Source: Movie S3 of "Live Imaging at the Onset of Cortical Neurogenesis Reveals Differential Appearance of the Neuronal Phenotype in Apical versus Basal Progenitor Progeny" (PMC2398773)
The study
The authors film slice cultures of dorsal telencephalon from double transgenic mouse embryos to follow neurogenic progenitors, which divide at either the apical (ventricular) or the basal side of the ventricular zone, and any daughter cells.

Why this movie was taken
It is an example of one tracked progenitor in an acute 500 µm slice from an E12.5 Tis21-nucGFP/Tubb3-mGFP embryo, with no other treatment stated. Both reporters are GFP, shown in white, and are told apart by location: nuclear GFP (Tis21 promoter) marks neurogenic progenitors and can be inherited by their daughters; membrane/Golgi GFP (Tubb3 promoter) marks neurons and their processes. Nuclear GFP spreads through the cell body during mitosis. Single panel, two-photon, maximum projection of selected planes 2.7 µm apart, one frame every 12 min, 41 frames. No clock, labels or scale bar are visible in the two frames seen. In the matching figure the apical surface is down, with the ventricular zone below the cortical plate; the movie appears to have the same orientation.

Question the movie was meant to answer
How do the tracked progenitor and any daughters behave over time, where do their nuclei lie, and is neuronal membrane GFP detectable in any daughters?

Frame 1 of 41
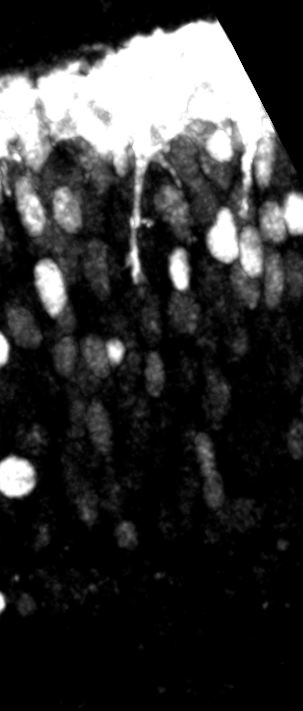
This is the wall of the E12.5 mouse dorsal telencephalon, where progenitors in the ventricular zone supply the neurons accumulating on its basal side. Apical progenitors are known to span the wall and move their nuclei with the cell cycle, with S phase basally and mitosis at the ventricle. Basal progenitors instead retract from the ventricle and divide away from it, mostly producing neurons. Tis21-nucGFP marks progenitors committed to neurogenic division, but because GFP is inherited, a lit nucleus may also belong to a newborn neuron; Tubb3-mGFP in membrane and Golgi reports that a cell has started neuronal differentiation.

Now the neuronal layer is already dense with Tubb3-mGFP, and its neurons send processes apically between the progenitors, one bearing a short side branch. Below it, mostly radially elongated nuclei sit at many depths, as expected of an asynchronous population. Their Tis21-nucGFP varies widely, with the brightest mostly in the basal half, perhaps reflecting how long each cell or its mother has expressed the reporter. One strongly labelled, round cell deeper in the ventricular zone could be rounding for mitosis, but a single frame cannot show this.

The tracked progenitor is not yet identifiable. The movie will test where it divides, where its daughters' nuclei go, and whether either acquires detectable Tubb3-mGFP.

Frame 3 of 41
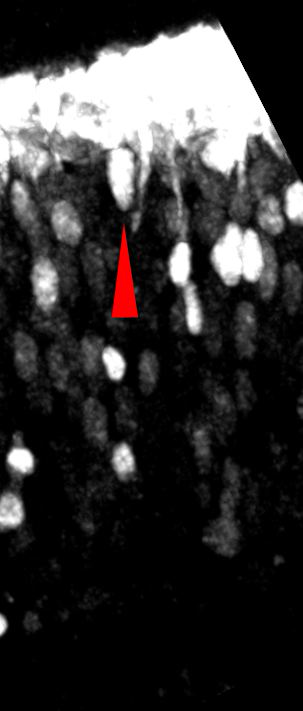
The tracked progenitor, now marked by the arrowhead, has its nucleus at the basal border of the ventricular zone, just under the neuronal layer. It is strongly Tis21-nucGFP-positive, smooth and radially elongated, so it is in interphase. It was absent or only faintly visible at the start. Appearing within one 12-minute step is too fast for new GFP synthesis, so it probably entered the imaged planes. Over the next step it barely moves, and its position alone does not reveal whether it will divide here or travel to the ventricle.

Deeper, the round cell noted earlier changes shape, and two smaller bright bodies then lie radially apart near its site, the upper with a basal process. This fits a division, but a second cell entering the planes is also possible.

Beside the tracked cell, the Tubb3-mGFP process loses its side branch and shortens stepwise, suggesting retraction, though it may be leaving the planes. The bright pair farther along was already two nuclei, now pressed together.

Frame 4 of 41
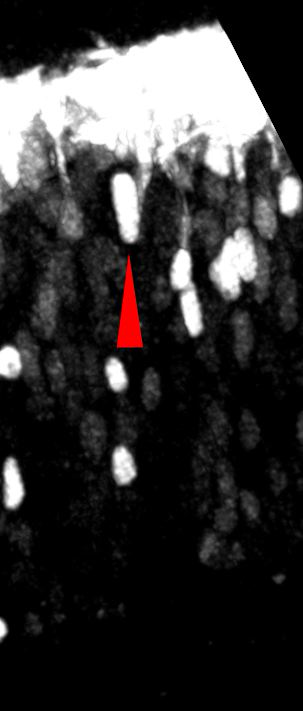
The tracked progenitor has begun moving its nucleus toward the ventricle. In one 12-minute step the nucleus leaves the underside of the neuronal layer and shifts apically by about half its own length, while the strongly Tis21-nucGFP-positive nuclei below it move much less, so tissue drift cannot account for it. It also looks longer at unchanged width, its apical end advancing farther than its basal end, as expected of a nucleus drawn forward from its leading end, although the neuronal layer may have hidden its basal end before. GFP stays confined to a smooth nuclear shape, so the cell is still in interphase. This fits the G2 apical migration known for apical progenitors, probably driven by motors, but a basal progenitor could also make a short apical shift before dividing.

The Tubb3-mGFP process beside it is shorter again, consistent with retraction. Deeper, the suspected daughter pair is replaced by one elongated body, while another bright cell appears well basal to it. Cells may be moving or changing planes, so the earlier division reading remains unproven.

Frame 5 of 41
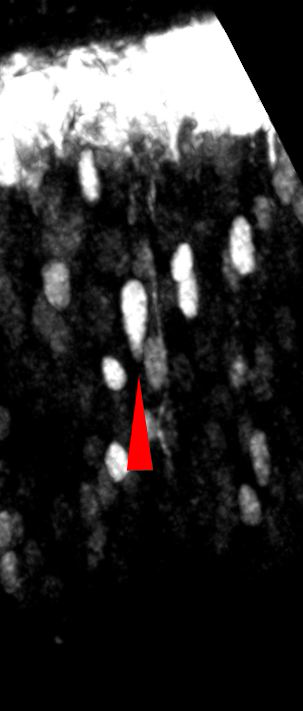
The tracked progenitor is now moving its nucleus rapidly toward the ventricle. In 12 minutes the nucleus travels about one and a half of its own lengths, much farther than in the previous step, while the strongly labelled nuclei just apical to it and the pair beside it barely shift. Its original site is empty, though the imaged planes have clearly changed, so its identity also relies on the arrowhead. The nucleus is now a teardrop tapering apically, as if its leading end were being drawn into the cell's narrow apical process, probably by microtubule motors; pushing from behind by actomyosin could contribute. Nuclear GFP remains confined, so mitosis has not begun. A run this long favours G2 migration toward an apical division, without excluding a basal one.

A long, thin process now lies beside the nucleus, probably Tubb3-mGFP-positive and belonging to another cell. Its sudden appearance suggests a plane change, which weakens my earlier retraction reading.

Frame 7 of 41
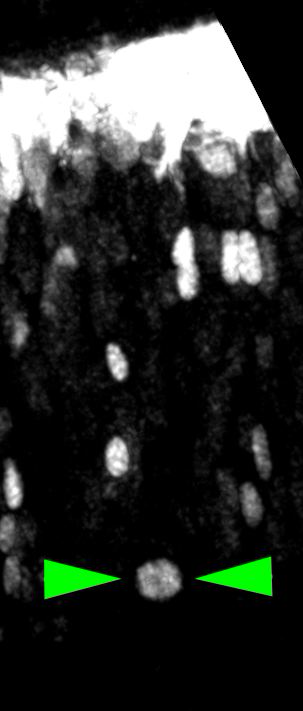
The tracked progenitor has reached the ventricular surface and entered mitosis, which favours an apical division over a basal one. In a single 12-minute step its nucleus covers roughly three and a half to four of its own lengths, more than twice the previous step, and a large round cell appears at the apical edge of the tissue, nearly in line with the vacated site. Deeper nuclei hardly move meanwhile, so this is not drift. Because arrival and rounding both fall between two frames, the identity across this jump rests on the arrowhead. The cell's Tis21-nucGFP is now dimmer and fills a broad sphere with a darker patch inside, as expected when the nuclear envelope breaks down, GFP dilutes into the cytoplasm and condensed chromosomes exclude it.

Twelve minutes later the cell stays at the surface but looks slightly smaller and more even. The paired arrowheads imply that the authors score two daughters, yet I see one rounded body with no clear cleavage furrow. The daughters may still be pressed together or overlap in projection, so completed cytokinesis is not shown. Neither neuronal membrane GFP nor a process is evident on this cell.

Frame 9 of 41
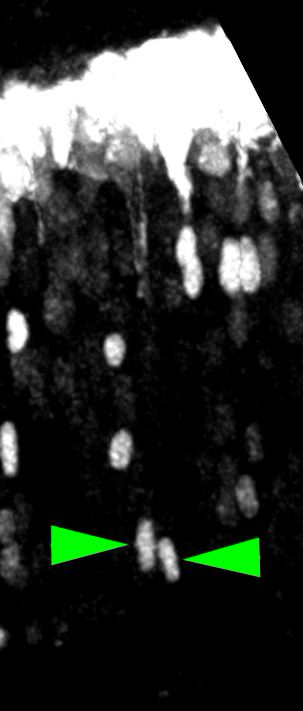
The tracked progenitor has completed an apical division, producing two daughters whose nuclei are already leaving the ventricular surface. In the first 12 minutes the round cell becomes two similar GFP-positive bodies, side by side along the ventricle, so it cleaved roughly perpendicular to that surface. The previous rounded cell was therefore still in mitosis, and the arrowheads anticipated its daughters.

By the next step both daughters have slim, radially elongated nuclei with brighter, sharply bounded GFP, as expected once nuclear envelopes re-form and re-import inherited Tis21-nucGFP. Both nuclei shift basally, one slightly ahead, while neighbouring nuclei hardly move. A quick first displacement after apical birth is known in mouse cortex, where processes squeezed aside by the rounded mother recoil and help push the daughters away (PMC5931692); that may apply here. The small lead does not show different fates.

Neither daughter shows detectable Tubb3-mGFP. Early signal is possible, since a daughter of a basal division in another slice of this study shows a process within one 8-minute frame. Its absence here means only that these daughters were not visibly labelled at birth. Near the neuronal layer, Tubb3-mGFP processes reappear or lengthen, through growth or changing planes.

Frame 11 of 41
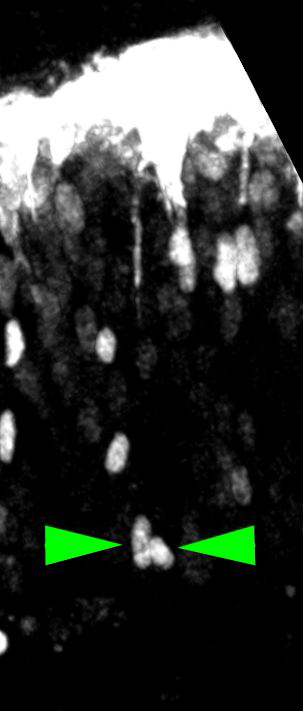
The daughters' nuclei have paused near the ventricle after their first basal shift. Over 24 minutes both move only about as far as the surrounding nuclei, so this is mostly tissue drift and I cannot credit either with further migration. The mother's nucleus covered several of its own lengths in the same time before mitosis, so the return is much slower. That fits the slower, less directed basal movement reported after apical divisions, which is probably partly passive as crowding displaces nuclei from the ventricle.

The nuclei now touch or overlap in projection. The more apical one becomes shorter, broader and tilted against its sister, while the other stays slim and radial. This may be local squeezing or rotation, and is not evidence of different fates. Both keep strong, similar inherited Tis21-nucGFP, and neither shows membrane Tubb3-mGFP or a process.

The thin Tubb3-mGFP process near the neuronal layer persists well basal to them, with no visible connection to either daughter.

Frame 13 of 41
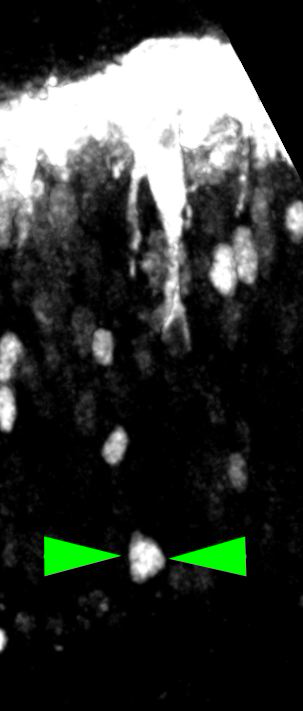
The two daughters stay close to the ventricle, about an hour or more after division, with no net basal departure. Their nuclei, separable at first, now share a single outline. This is overlap in projection, probably as they slide past each other in depth, rather than fusion. The slim nucleus's basal tip draws down and the pair settles apically by about a third of a nuclear length, while the strongly labelled nucleus just basal to them does not follow. So drift alone does not explain it, although rotation or changed overlap could. Such small reversals fit loosely directed nuclear movement in early G1. Tis21-nucGFP remains strong, with no Tubb3-mGFP outline or process on either daughter.

Near the neuronal layer, a thick Tubb3-mGFP process now reaches apically and ends by forking around a dim cell body, either its own or a neighbour's. Its first long appearance coincides with loss of the bright nuclei there, so a plane change contributes. In the next step its tip extends farther by about half a nuclear length while the pair of bright nuclei beside it stays in view, which favours real apical growth. At the tissue's edge, two nuclei approach each other along the radial axis, showing neighbours moving independently.

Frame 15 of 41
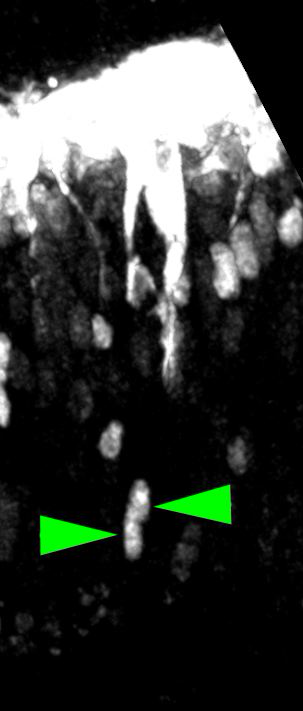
The daughters' nuclei have resumed basal migration, now in single file along the radial axis. Little changes in the first 12 minutes beyond a basal tip lengthening from their shared outline. In the next 12 the leading nucleus advances by about one of its own lengths and the trailing one by roughly a third, while the bright nucleus just basal to them barely moves. This supports the earlier reading of overlap rather than fusion. Both nuclei are slim, as if threading the same narrow gap between packed cells. Sister nuclei born at the ventricle are known to leave one after the other, the sister inheriting the mother's basal process moving first and more directly (PMC4309187); no membrane label shows whether that is so here. The arrowheads suggest that the formerly more apical sister now leads, but the overlap makes that exchange uncertain, and the lead itself does not reveal fate.

Both keep inherited Tis21-nucGFP, without detectable membrane Tubb3-mGFP about 80 minutes after division. The thick Tubb3-mGFP process first extends apically by about another nuclear length while the labelled nuclei beside it stay in view, so it is probably growing; its advance then nearly stops. A second process now outlines another dim cell body at its end.

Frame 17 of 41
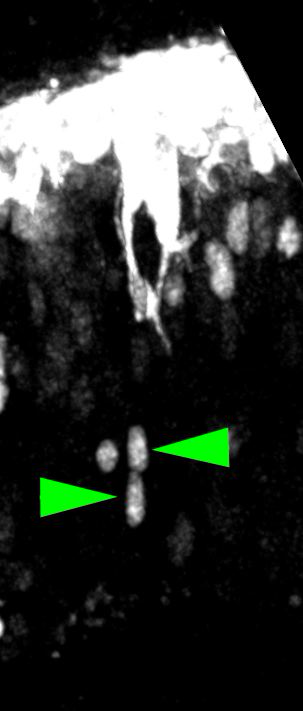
The two daughters keep moving their nuclei basally, and what looked like one outline has resolved into two nuclei lying end to end, confirming overlap rather than fusion. The leading nucleus advances by most of its length in the first 12 minutes and then slows, while the trailing one moves steadily at about a third of its length per step. Their movements therefore differ in timing, though both follow the same radial track.

The bright neighbour that lay ahead drifts slightly apically and rounds up in outline, and the leader is now level with it. These opposed movements rule out simple tissue drift; nuclei may be exchanging places in the crowded epithelium, although active transport in the daughters is equally possible.

About 1 h 45 min after division, both retain similar Tis21-nucGFP and show no Tubb3-mGFP outline. The Tubb3-mGFP processes above them converge around a dim cell body, and the longest tip ends less deep, through retraction or changing planes, still well basal to the daughters.

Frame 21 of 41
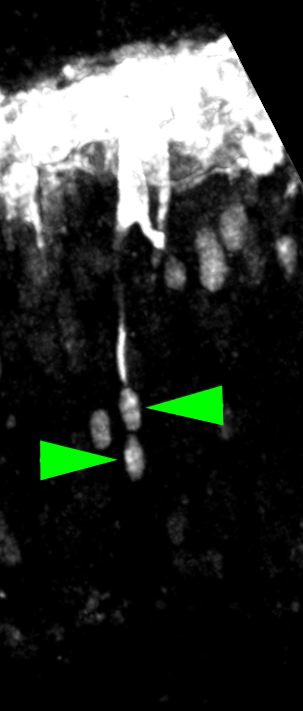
The daughters' nuclei pause for about 36 minutes and then jump basally together, so their migration is saltatory. During the pause the leader even slips back slightly, while the bright neighbour lengthens and drifts basally, weakening my earlier reading that it was exchanging places with them. In the last 12 minutes the leader advances by most of its length and the trailer by somewhat less, while the neighbour barely moves. Tissue drift cannot explain that; active transport or local release of crowding could.

A Tubb3-mGFP process now ends at the leader's basal pole. It had first reached deeper to a separate dim cell body, probably a young neuron, which then faded, perhaps by leaving the imaged planes. The process is therefore more likely that neuron's, met or overlapped by the advancing daughter, than one newly made by her. Neither daughter has a Tubb3-mGFP outline about 2.5 hours after division, and both keep similar Tis21-nucGFP.

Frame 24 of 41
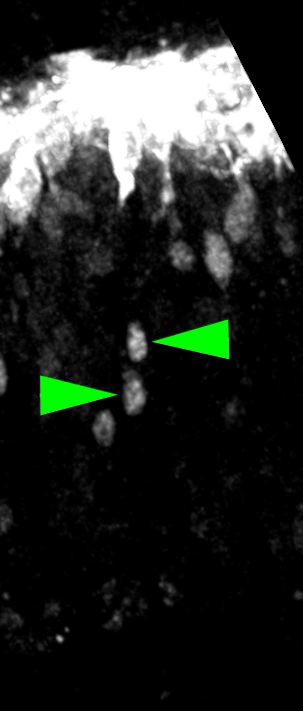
The daughters' nuclei keep migrating basally in tandem, and both have now passed the bright neighbour. They make a burst of nearly one nuclear length in the first 12 minutes while that neighbour slips slightly apically, so the burst is not tissue drift. They then slow to roughly a third of a length per step, part of it shared with the neighbour. Their spacing hardly changes, perhaps because they follow the same gap between packed cells or remain mechanically coupled. The leader is now past the middle of the ventricular zone.

The Tubb3-mGFP process at the leader's basal pole disappears within one step, leaving only a faint remnant, as she advances into its place without a labelled outline. This supports its belonging to another cell, whether it retracted or left the planes. Processes under the neuronal layer also end less deep.

Just over 3 hours after division, both daughters retain similar Tis21-nucGFP without detectable Tubb3-mGFP. A dim cap on the trailer's basal end may be an overlapping nucleus.

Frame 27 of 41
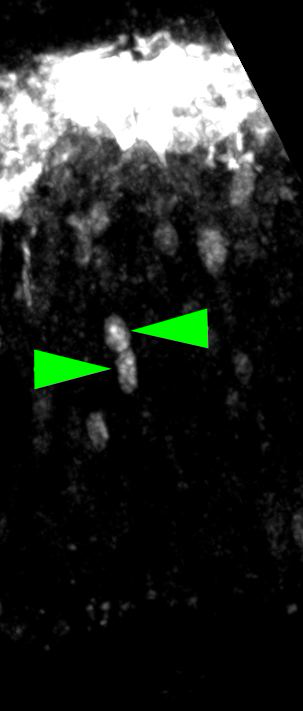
The trailing daughter's nucleus catches up with its sister's, because the leader stalls while the trailer keeps going basally. Both barely move in the first 12 minutes, then each advances by about a third of a nuclear length. In the last step the leader slips slightly apically and the trailer gains again, closing the gap until they touch. The bright neighbour behind ends slightly more apical, so the trailer's gain is not drift. The leader has also moved sideways and become broader, while the trailer stays slim. Perhaps the leader has met more crowded cells and the trailer still follows the narrow gap, so the earlier constant spacing did not reflect tight coupling.

Nearly 4 hours after division, both keep similar Tis21-nucGFP without a Tubb3-mGFP outline; the trailer's dim cap is gone. Under the neuronal layer, the thick Tubb3-mGFP process shortens step by step, consistent with retraction, while a thin one appears elsewhere, unconnected to the daughters. Shifting planes could explain both.

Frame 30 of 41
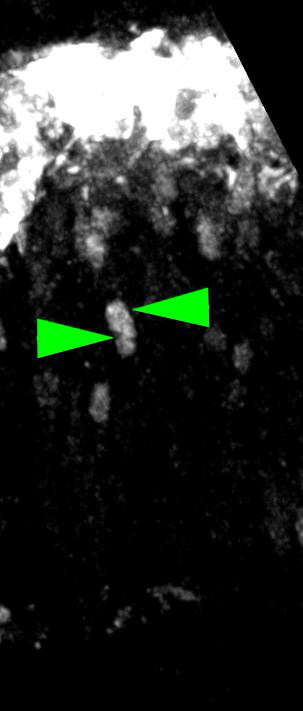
The trailing daughter's nucleus closes further on its stalled sister but does not pass it. In the first 12 minutes both nuclei and the bright neighbour behind shift basally by a similar fraction of a nuclear length, which is probably mostly tissue drift. The leader then slips slightly apically while the trailer advances, so the gap between their centres falls to little more than half a nuclear length. In the last step both daughters and the neighbour move basally about equally, again mostly drift. Only the middle step's gain is clearly the trailer's own movement. The nuclei now overlap within one notched outline, the leader still basal and to the same side, so they probably lie at different depths.

The leader sits roughly two thirds of the way from ventricle to neuronal layer, below another strongly labelled nucleus. Crowding there may be holding it back, but an intrinsic pause is equally possible.

About 4 h 25 min after division, both nuclei keep Tis21-nucGFP. The trailer looks about a quarter dimmer where the two are separable, perhaps because it lies nearer the limit of the imaged planes. Neither daughter has a Tubb3-mGFP outline or process. Detectable neuronal differentiation thus still lags behind basal nuclear migration. The thin Tubb3-mGFP process under the neuronal layer vanishes within one step, favouring a plane change over retraction.

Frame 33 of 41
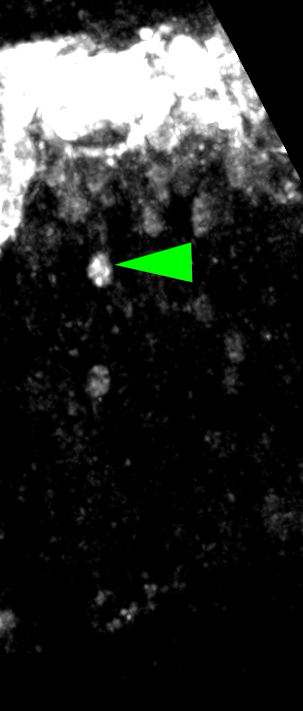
The two daughters' paths diverge: the leading nucleus resumes basal migration and its sister drops out of view. In the first 12 minutes the pair and the bright neighbour behind shift basally together, so that step is mostly drift. The leader then moves about twice as far as the neighbour, while its sister only keeps pace with it. The pair resolves into two end-to-end nuclei, supporting overlap. The leader kept its basal position on the same side of its sister throughout the overlap, and the arrowheads agree, so the sisters have most likely not exchanged places. In the last step it gains another half length while the neighbour holds still, reaching about three quarters of the way to the neuronal layer. It has become rounder, perhaps in a roomier space.

The trailing nucleus first shrinks and dims, then vanishes with its arrowhead. It has probably left the imaged planes; death is possible, but no clear fragments remain.

About 5 h after division, the visible daughter retains strong Tis21-nucGFP without a membrane outline. A faint streak lies basal to it, too weak and disconnected to call a Tubb3-mGFP process.

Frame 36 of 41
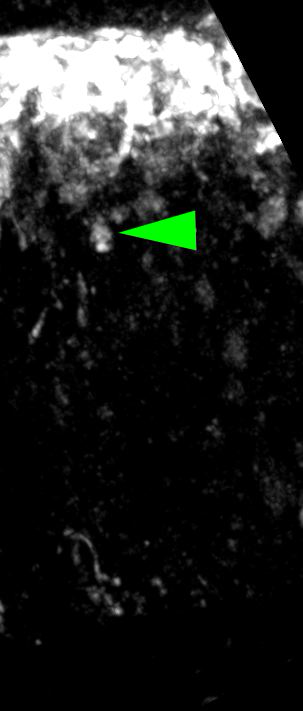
The visible daughter's nucleus slows and then stops below the crowded nuclei under the neuronal layer. It is about four fifths of the way up from the ventricle, still one to two nuclear lengths short of where the mother's nucleus began. It shifts basally by roughly half its length, then a little less, and then barely moves. The bright neighbour moves the same way in the first two steps by about half as much or more, so the daughter's own migration is small. Crowding ahead could be holding it, or the nucleus may have reached its basal station.

Its inherited Tis21-nucGFP becomes dimmer and patchier but stays nuclear, giving no sign of mitosis. The neighbour fades out and the neuronal layer loses brightness too, so changing planes or weaker signal explain this better than reporter loss. The sister remains out of view.

About 5.5 h after division, this daughter has no Tubb3-mGFP outline, and the earlier faint basal streak is gone. Thin processes appear apical to it, one almost in line with it but separated by a gap, and a curved one lies near the ventricle. They are probably Tubb3-mGFP-positive and none visibly joins it. In another slice of this study, neuronal processes grow to the ventricle and flatten there, which the curved ending resembles; their abrupt arrival here still favours a plane change over growth.

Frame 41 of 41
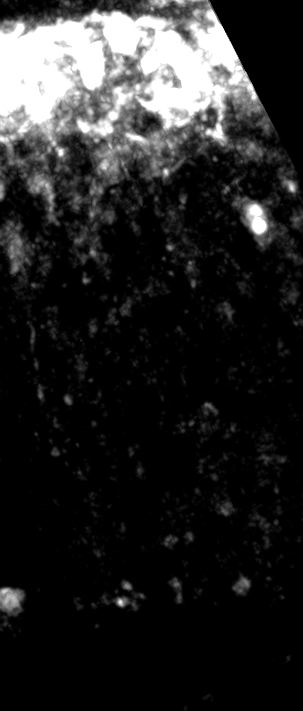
The visible daughter's nucleus ends its track below the neuronal layer, still at least one nuclear length short of where its mother's began. It shifts basally by about three quarters of a nuclear length, but the neuronal layer and ventricular edge drift the same way, so its own migration is slight. Its Tis21-nucGFP holds until frame 38, fades in frame 39, is barely detectable in frame 40, and then the arrowhead is gone. It has probably left the imaged planes; there are no mitotic rounding or fragments.

No Tubb3-mGFP outline appears on it up to about 6.4 h after the apical division. It may be a basal progenitor or a neuron whose reporter is still undetectable; its sister's later fate is unknown.

A beaded Tubb3-mGFP process beside it reaches farther apically, then fades, without joining it. At the tissue edge, a bright cell appears, and in the last frame two small, intense round bodies lie within one dimmer outline, perhaps a dying cell's fragments; products of a basal division are possible but no earlier mitotic stage is clear. A round cell persists at the ventricle, possibly in mitosis.

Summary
In the E12.5 dorsal telencephalon, progenitor nuclei move between the ventricle and the neuronal layer while neurons accumulate basally. The tracked Tis21-nucGFP-positive progenitor, first marked at 12 min, began with its nucleus just under the neuronal layer. From 24 min the nucleus moved apically with increasing speed, and the cell rounded at the ventricle by 60 min, with GFP spread through the cell body as expected in mitosis. It divided by 84 min into two daughters lying side by side along the ventricle.

Both daughters re-formed slim, labelled nuclei, made a quick first basal shift, lingered apically for about an hour, and then moved basally in bursts and pauses, mostly in single file. The trailing nucleus caught up with its sister at about 5.2 h and overlapped it without passing. The trailer dropped out of view around 6.4 h, probably by leaving the imaged planes. The leader slowed about four fifths of the way to the neuronal layer, one to two nuclear lengths short of the mother's starting place, then faded from view by about 8 h. Neither visibly divided again or acquired detectable Tubb3-mGFP. Elsewhere, Tubb3-mGFP processes extended into the ventricular zone.

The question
The movie answers clearly for the division and partly for the daughters. The progenitor migrated apically (frames 4–6), was in apical mitosis (6–7) and had produced two daughters by frame 8; her identity across the long jump from frame 5 to 6 rests on the arrowhead. Both nuclei then moved basally (15–32), and the one still visible ended below the neuronal layer (36–40). Neuronal membrane GFP was not detectable in either daughter, for about 5 h after division in one and up to 6.4 h in the other. Nearby Tubb3-mGFP processes never clearly joined them.

In two E10.5 slices of the same study, a daughter of a basal division showed a process within about 8 min, and one daughter of a subapical division after about 2.3 h, although her sister had no evident process for about 4 h. Neuronal labelling is therefore late or absent here by comparison. Stage and cell type differ, and nuclei in the ventricular zone dimmed during filming, so weak late membrane signal could be missed. The daughters could be basal progenitors or early neurons. Overlap in frames 12–14 hides which sister took the lead; after that the order held.

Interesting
First, the mother's nucleus crossed most of the ventricular zone in about 36 min, whereas the visible daughter needed roughly 5 h to cover a little less, about a tenfold difference. Apical movement is known to be more directional than basal movement in mouse cortex (PMC4309187), and active apical transport with a partly passive, crowding-driven return could explain it. I am confident of the difference but not its cause. Acute inhibition of dynein or myosin II, or blocking apical arrivals by S-phase arrest, would test it.

Second, the daughters shared a radial track, but left one after the other and their spacing changed as the trailer caught up (frames 24–30). Sequential departure is typical of sister nuclei, the one inheriting the basal process moving first (PMC4309187), so the leader may be that sister; this movie cannot show it. I am moderately sure of the shared track. Sparse membrane labelling with full-depth stacks would show which daughter kept the process, and laser ablation of one sister would test coupling.

Third, a Tubb3-mGFP process met the leader's basal pole at frame 21 and was gone soon after. It could be a brief contact between a young neuron and the daughter, but overlap or a plane change is equally plausible. Two-colour labelling in thicker stacks, with Notch reporter imaging, could test contact and signalling.

